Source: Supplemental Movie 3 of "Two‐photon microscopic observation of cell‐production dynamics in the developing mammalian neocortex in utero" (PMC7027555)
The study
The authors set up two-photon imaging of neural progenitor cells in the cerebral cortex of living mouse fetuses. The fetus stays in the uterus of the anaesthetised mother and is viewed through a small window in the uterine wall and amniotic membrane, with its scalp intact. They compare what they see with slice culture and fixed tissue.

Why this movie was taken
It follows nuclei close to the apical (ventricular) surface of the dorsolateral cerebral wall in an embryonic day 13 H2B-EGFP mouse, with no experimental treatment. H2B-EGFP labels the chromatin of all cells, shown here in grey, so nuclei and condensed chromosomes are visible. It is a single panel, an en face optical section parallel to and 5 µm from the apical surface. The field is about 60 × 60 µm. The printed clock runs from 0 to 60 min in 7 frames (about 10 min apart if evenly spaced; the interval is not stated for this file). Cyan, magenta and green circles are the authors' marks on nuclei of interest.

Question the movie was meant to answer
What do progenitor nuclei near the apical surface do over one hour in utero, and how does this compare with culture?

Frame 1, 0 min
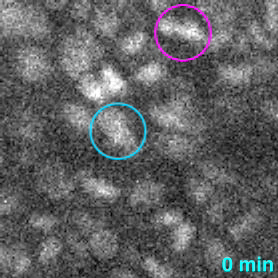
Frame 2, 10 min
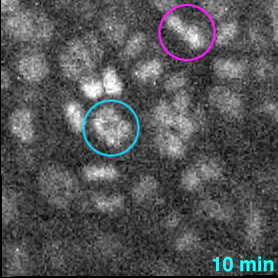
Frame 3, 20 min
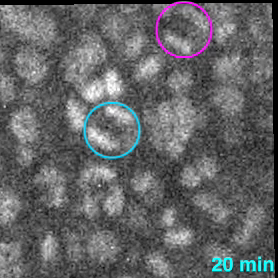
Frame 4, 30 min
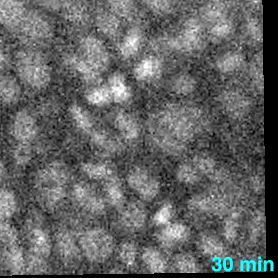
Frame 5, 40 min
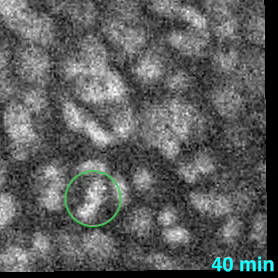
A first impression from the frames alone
A second compact nuclear pair stays in place near the ventricle for about an hour. Frames: two compact bright masses about 4 µm apart appear with almost the same spacing, orientation and position at 0, 20, 30, 40, 50 and 60 min. They are not clear at 10 min, when the whole lower field is dim. The notes do not follow this pair. Knowledge: daughters are expected to decondense and leave the surface in early G1, and the daughters of the 10 min division had largely left this plane by 50 min. Inference: these could be sisters that stay apically for much longer, dying cells with condensed chromatin, or two separate narrow nuclei or end-feet-level nuclear tips. If they are sisters, apical residence after division would differ greatly between pairs.

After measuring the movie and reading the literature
Two small nuclei linger together near the ventricle
In one living mouse fetus, one pair of small neighbouring nuclei occupies the same spot near the brain's inner surface in all 7 frames of an hour, which is within the known range for slow newborn cells, but whether they are sisters, or even the same two nuclei throughout, is untested.

What cannot be tested comes first. The movie does not show these nuclei being born or leaving, gives one plane every 10 min, and carries no marker. Sisterhood, identity and cell state are therefore inference.

After a cortical progenitor divides at the ventricular surface, its two daughter nuclei normally leave one after the other. The first reader saw two small bright nuclei apparently staying side by side for an hour.

One such pair, in one movie, is present in 7 of 7 frames, including the dim 10 min frame. Its spacing goes from 4.8 to 4.2 µm. Three of 34 close pairs, this one included, are found again in every frame, against none when positions are shuffled. The measure can detect departure: at the sites of two known daughters contrast falls to about the level of random sites by 50-60 min, while the pair stays at 2.8-3.1.

Several measurements weaken the story. Two other close pairs and 14 of 67 single objects persist equally. The pair axis turns by about 20 degrees, and the long axes of the two masses change by 60-70 degrees between 0 and 20 min, so the same nuclei may not be present throughout. The masses do not dim with time and are somewhat brighter against their surroundings than the known daughters 10-20 min after birth, which is not what simple decondensation predicts. They are nevertheless not outliers, ranking 3rd to 20th of 47-61 peaks except in the dim frame, and no fragmentation is seen. Death is unlikely but untested.

Movie 2 is a crop of the same recording that excludes the pair, so there is no independent repeat. Fig 3b shows the pair without comment, and Fig 3f plots only earlier-leaving daughters, about 20-45 min in utero. Late sisters are said to leave within 50-60 min in slices. The nearest paper, from the same laboratory, gives 39 +/- 15 min for early and 82 +/- 39 min for late sisters at this depth, with a faster smaller series of 33 +/- 6 and 58 +/- 17 min. An hour is thus ordinary for a late sister but long for an early one.

I judge slow but normal sisters the best single reading (45%), with unrelated narrow nuclei or nuclear tips close behind (35%). Large variation in residence time is already known. What would be new, both sisters staying for an hour in utero, rests on at most one unproved pair. The authors' 5-min z-stack could decide.

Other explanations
(1) Two unrelated narrow nuclei, or tips of nuclei centred at another depth: 35%. For: 14 of 67 single objects and 2 other close pairs persist equally; no decondensation needed; outlines vary between frames. Against: compact and brighter than most tips should be. Needs the z-stack (2 µm steps were taken by the authors), not available.
(2) Turnover, different nuclei at one site: 12%. For: long axes changed by 60-70 degrees between 0 and 20 min across the dim frame. Against: centroids and spacing are continuous. Needs the 5-min frames, which exist only for the Movie 2 crop that excludes the pair.
(3) Dying cells: 7%. For: contrast stays at 2.8-3.3 late in the hour without fading. Against: not the brightest objects, elongated, no fragmentation seen. No death marker; a word search found no mention of dying or pyknotic cells.
(4) Imaging artefact: 1%. Frames differ and shapes change.

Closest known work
PMC5931692 (Shinoda 2018; opened, keyword passages) is nearest: early and late sister departure from the 5 µm plane, 39 +/- 15 and 82 +/- 39 min. Same: nuclei residing in the subapical plane for an hour or more, with large variation between cells. Differs: slices, births observed; here in utero, birth unseen. After laser decompression of their surroundings, daughters in that study did not leave for up to 80 min, so both sisters staying is known under perturbation. Left as new: at most one unproved in utero example of two adjacent nuclei both staying for 60 min without treatment.
PMC4309187 (review; opened, keyword passages): sequential sister departure, basal-process heir first.
PMC7027555 (source; opened).
PMC2398773 and PMC11457502: search results only, not opened.

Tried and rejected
Drift correction: not needed, 0-2 px. The first two-Gaussian fit failed at 0 min and was redone with several starts. Patch persistence was uninformative, high everywhere; replaced by object matching with a shuffled null. The pair was sought in Movie 2 at 5 min, but maps to x about 209-246 of a 210-px crop. Half-maximum area sometimes merged masses, and some seeds caught the wrong object (a metaphase plate; daughter a at 40 min), so no growth rate is claimed. The departure measure was then checked on known daughters: within the Movie 2 outlines their mean contrast falls from 2.3 at 40 min to 1.6-1.7 at 45-55 min, so the measure does detect departure. Outlined areas in a check include the drawn margin and are not comparable with a check. My earlier statements that the masses narrow and that sisterhood is about 60% likely were withdrawn: narrowing was not shown, and late contrast exceeds that of the known daughters. Searches found nothing closer.

